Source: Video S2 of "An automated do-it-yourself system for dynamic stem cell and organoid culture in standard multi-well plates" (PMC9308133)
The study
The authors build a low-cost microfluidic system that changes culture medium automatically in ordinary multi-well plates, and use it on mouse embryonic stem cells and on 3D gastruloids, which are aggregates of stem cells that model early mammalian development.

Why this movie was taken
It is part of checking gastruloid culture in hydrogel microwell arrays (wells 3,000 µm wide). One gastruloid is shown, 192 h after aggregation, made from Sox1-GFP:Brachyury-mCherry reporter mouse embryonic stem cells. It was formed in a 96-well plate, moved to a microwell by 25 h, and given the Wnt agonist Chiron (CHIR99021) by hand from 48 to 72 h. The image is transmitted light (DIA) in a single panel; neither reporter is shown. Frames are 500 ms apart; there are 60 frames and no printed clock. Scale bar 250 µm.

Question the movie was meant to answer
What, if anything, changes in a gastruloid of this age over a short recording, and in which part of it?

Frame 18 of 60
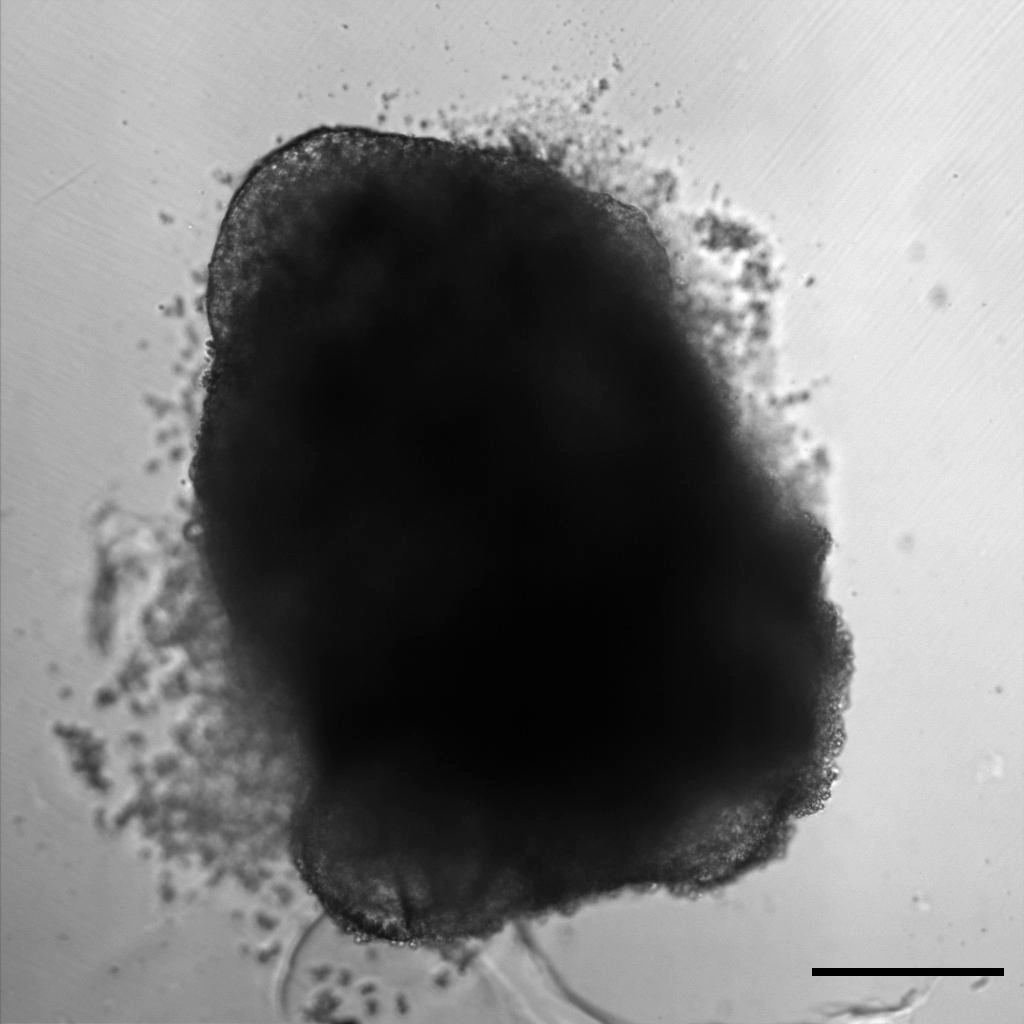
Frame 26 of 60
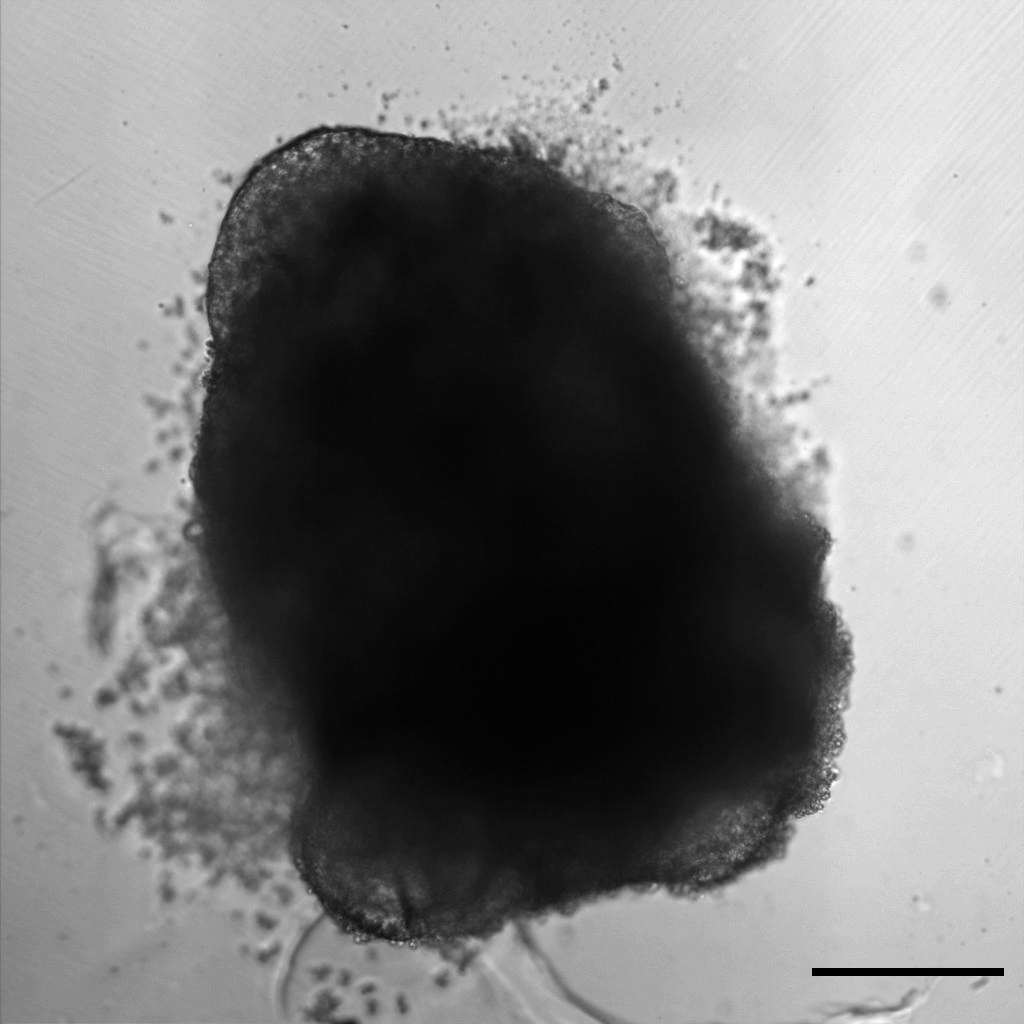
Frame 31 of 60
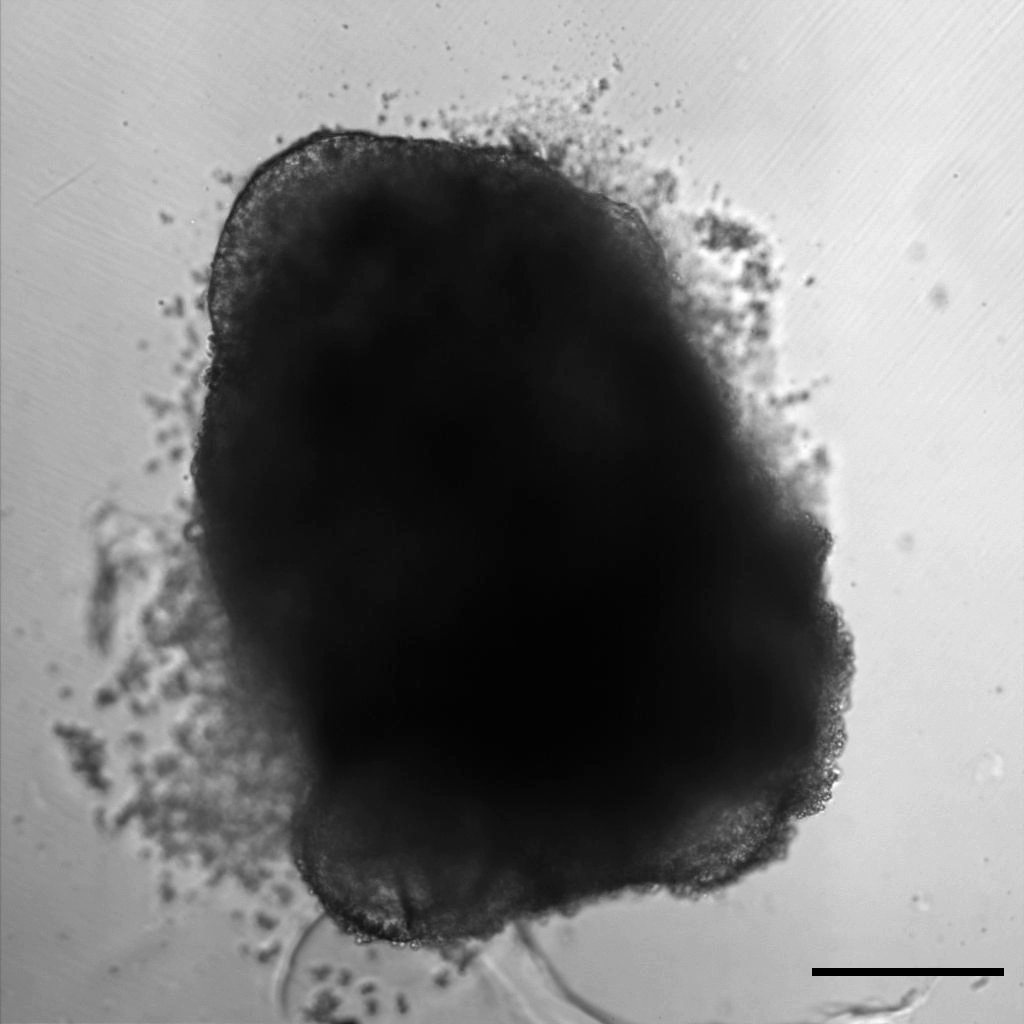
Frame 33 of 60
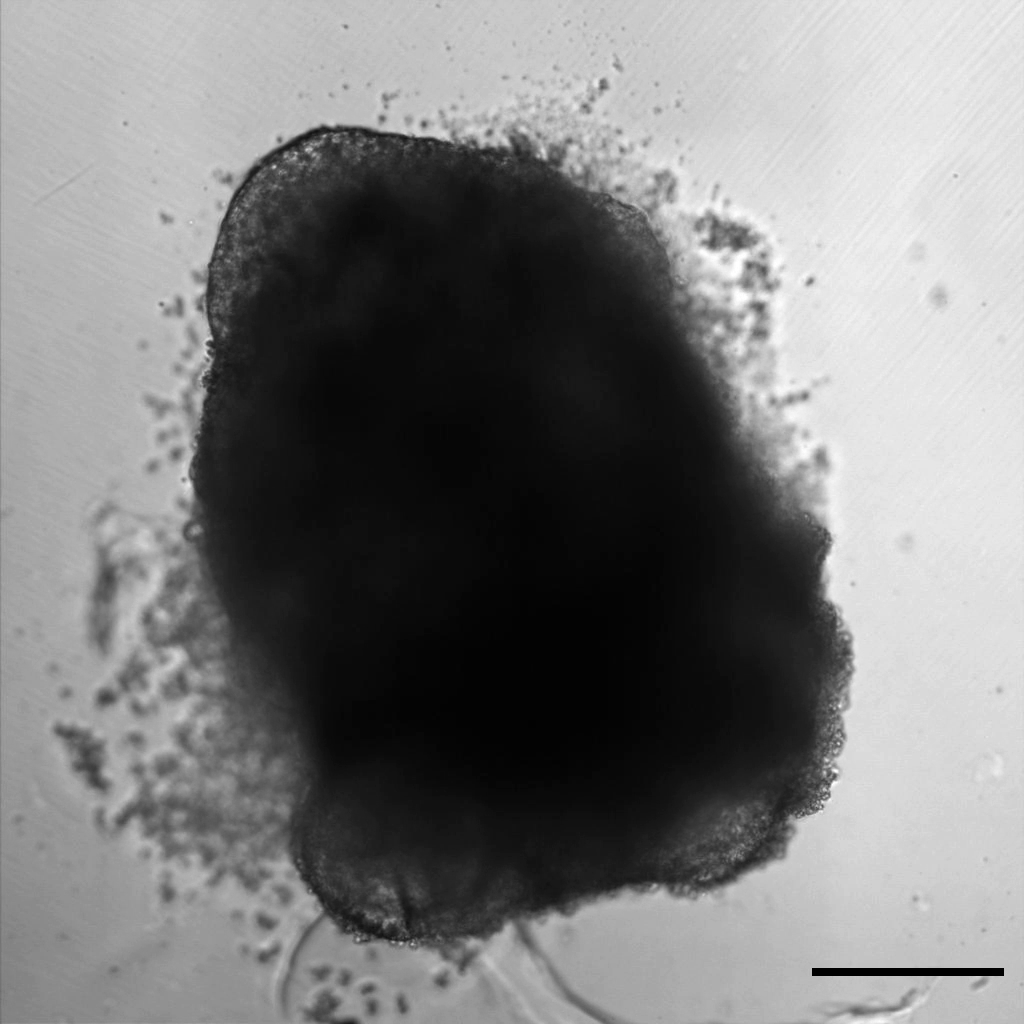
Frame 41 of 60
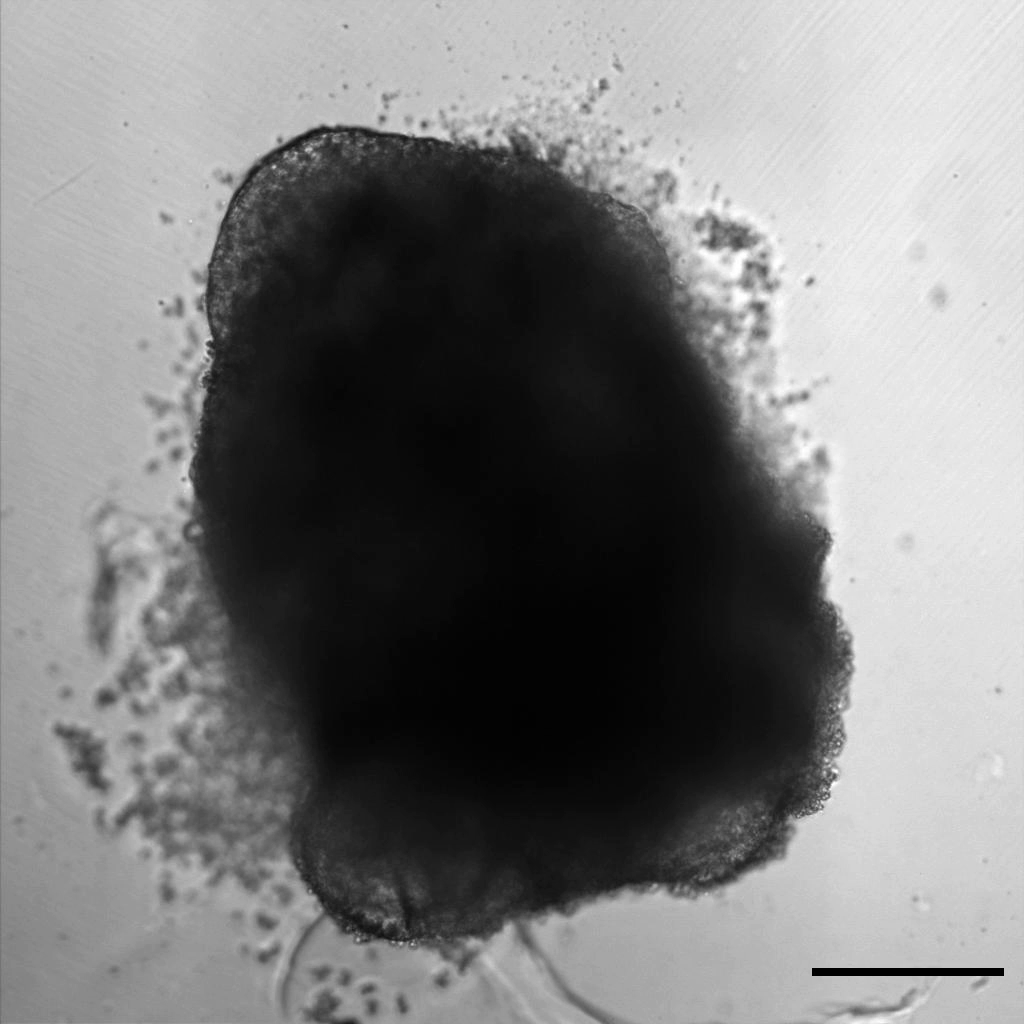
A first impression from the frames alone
The beats may come in two forms, so one stereotyped twitch sampled at different moments may not explain them. The notes read the 8-12 s beats as late stages of the twitch seen at 15 s. In that twitch the strong lobe pull (frame 31) comes exactly one sample before the bulge-dominated stage (frame 32). If frames 19, 21, 23 and 25 caught the same late stage, frames 18, 20, 22 and 24 should show the strong lobe pull, but they are reported at rest. Conversely, the equally strong lobe pull at frame 45 should leave the bulge drawn in at frame 46, yet everything is at rest there, and the same holds after frame 55. Inference: there are at least two contraction modes, one bulge-weighted and one lobe-weighted, and frames 31-32 may contain both in sequence. Two foci, a shifting pacemaker, or conduction between the regions that sometimes fails would each do this. Twitches of variable length, or uneven frame intervals, are the main alternatives.

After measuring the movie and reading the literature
Beats show two movement patterns; cause undecided
In one beating mouse stem-cell aggregate, eight of twelve movement snapshots show mainly the top and right walls pulling in and four show mainly the top-left lobe, but at two pictures per second these could be stages of one beat or two kinds of beat.

The tests that would settle the cause (fast imaging, calcium imaging, frame times) cannot be run here, and the tests I could run do not choose clearly. What follows concerns one gastruloid and 12 event frames.

By 192 h most gastruloids in this study carry a beating, heart-like compartment, and this movie is the example. The first reader noticed that the beats do not look alike. That is correct. Background moved less than 0.1 px in frames 3-59 while tissue moved 0.6-1.4 px in the ten strong events, so this is tissue movement.

In 8 of 12 events the top wall and upper-right bulge draw in, and the top-left lobe stays or is pushed outward. In 4 of 12 the lobe draws in strongly (up to about 2 um), and in three of those the top wall is nearly still or bulges out; the fourth, frame 31, has both pulling. The bulge moves inward in all 12. The mean shapes are only weakly alike (cosine 0.25), and the reported rest frames are at rest.

Does this mean two kinds of beat? The first reader's reasoning excludes one narrow model: a fixed-length, lobe-first twitch with frames 31 and 32 as its stages. Frame 32 would be more than half a second into the beat while 17, almost the same shape, must be less. But nothing shows that 31 and 32 belong to one beat. If a twitch lasts under half a second, each isolated event is one random snapshot and quiet neighbours are expected.

The remaining evidence is balanced. Shapes fall in a plausible order and rotate with size (Spearman 0.95, n=8), as a travelling beat might, yet noise could produce that rotation. The middle of the sequence is empty, which my simulations give about four times more often with two modes, though frame 31 is a mixture. Grouping of similar beats in time is not significant (p=0.11). Timing is more irregular than any model I simulated, and a set of weak movements fits neither neatly. The direction of travel is not readable. Principal components, the test proposed, cannot tell the two apart (inference).

The paper reports how many gastruloids beat, not how. Changing beat origins are known in cardiomyocyte cultures, and paired foci and travelling calcium waves in early mouse heart. I found no gastruloid report of contraction order in limited searches. Verdict: two movement patterns are real; one travelling beat and two contraction modes are nearly equally likely; modest interest.

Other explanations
1. Two foci, shifting pacemaker or intermittent conduction (about 44%). FOR: empty middle of the fan (above); runs of one type; cardiomyocyte precedent. AGAINST: grouping in time is not significant (4 runs in 12 events, p=0.11; 10 strong events p=0.19); the gap is not significant against uniform angles (p=0.10); frame 31 mixes both; a passive wall can bulge when its neighbour pulls, so sign reversal is not proof.
2. Variable twitch duration or uneven/dropped frames (about 8%): no clock in the file, untested; it would rescue 31-32 as one twitch.
3. Artefact (about 2%): background still, fields reproducible, illumination only drifts. A small even/odd alternation in frames 2-16 (0.1-0.4 px) is unexplained: weak beats or video coding.
PCA, the proposed test, cannot decide: both models give two components (inference).

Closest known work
Nearest: PMC9541716 (passages opened): in murine cardiomyocyte cultures the excitation origin changes abruptly between beats, and PCA of activation times groups patterns. Same: pattern changes between beats; differs: electrodes on monolayers, many beats, activation times measured.
PMC4452796 (passages opened): rat monolayers, mean 1.3-2.8 activation sites in 30 s and pauses between bursts; other tissue.
PMC5059139 (passages opened): mouse embryo, discrete left and right foci at equal rate and laterally propagating calcium; propagating waves in embryoid bodies, 10 fps.
PMC11585638 (passages opened): mouse gastruloids with mainly anterior beating areas; no contraction order in passages read.
PMC8709242 (passages opened): review, none in passages read.
Rossi 2021, cited by the source, was not found in my searches.
Left as new: only the mechanical map of two patterns in one gastruloid; its cause is not established.

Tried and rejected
Stage motion: rejected.
Fixed rhythm: no frequency folds frames 16-60 well (0.84; simulated regular single beat 0.18). Observed value lies above the 95% range of every model simulated, including 20-40% interval variation, and worse than shuffled order, so neither model fits its timing well; my earlier wording that about 20% variation is needed is withdrawn.
Runs test p=0.11; gap test p=0.10. Chi2 for rotation within A not significant.
Simulated loop and mode shapes were chosen by hand with 45 frames and only runs having enough events kept; their rates are guides, not likelihoods.
Direction of travel: undecidable, the fan reads both ways.
Plane fit leaves 7-19% residual in events not used to build it.
Weak frames 8, 12, 14, 28, 34, 47, 52, 57 share one shape (cosines 0.84 or more) inside the fan at 44-65 degrees; unassigned, fits neither model neatly.

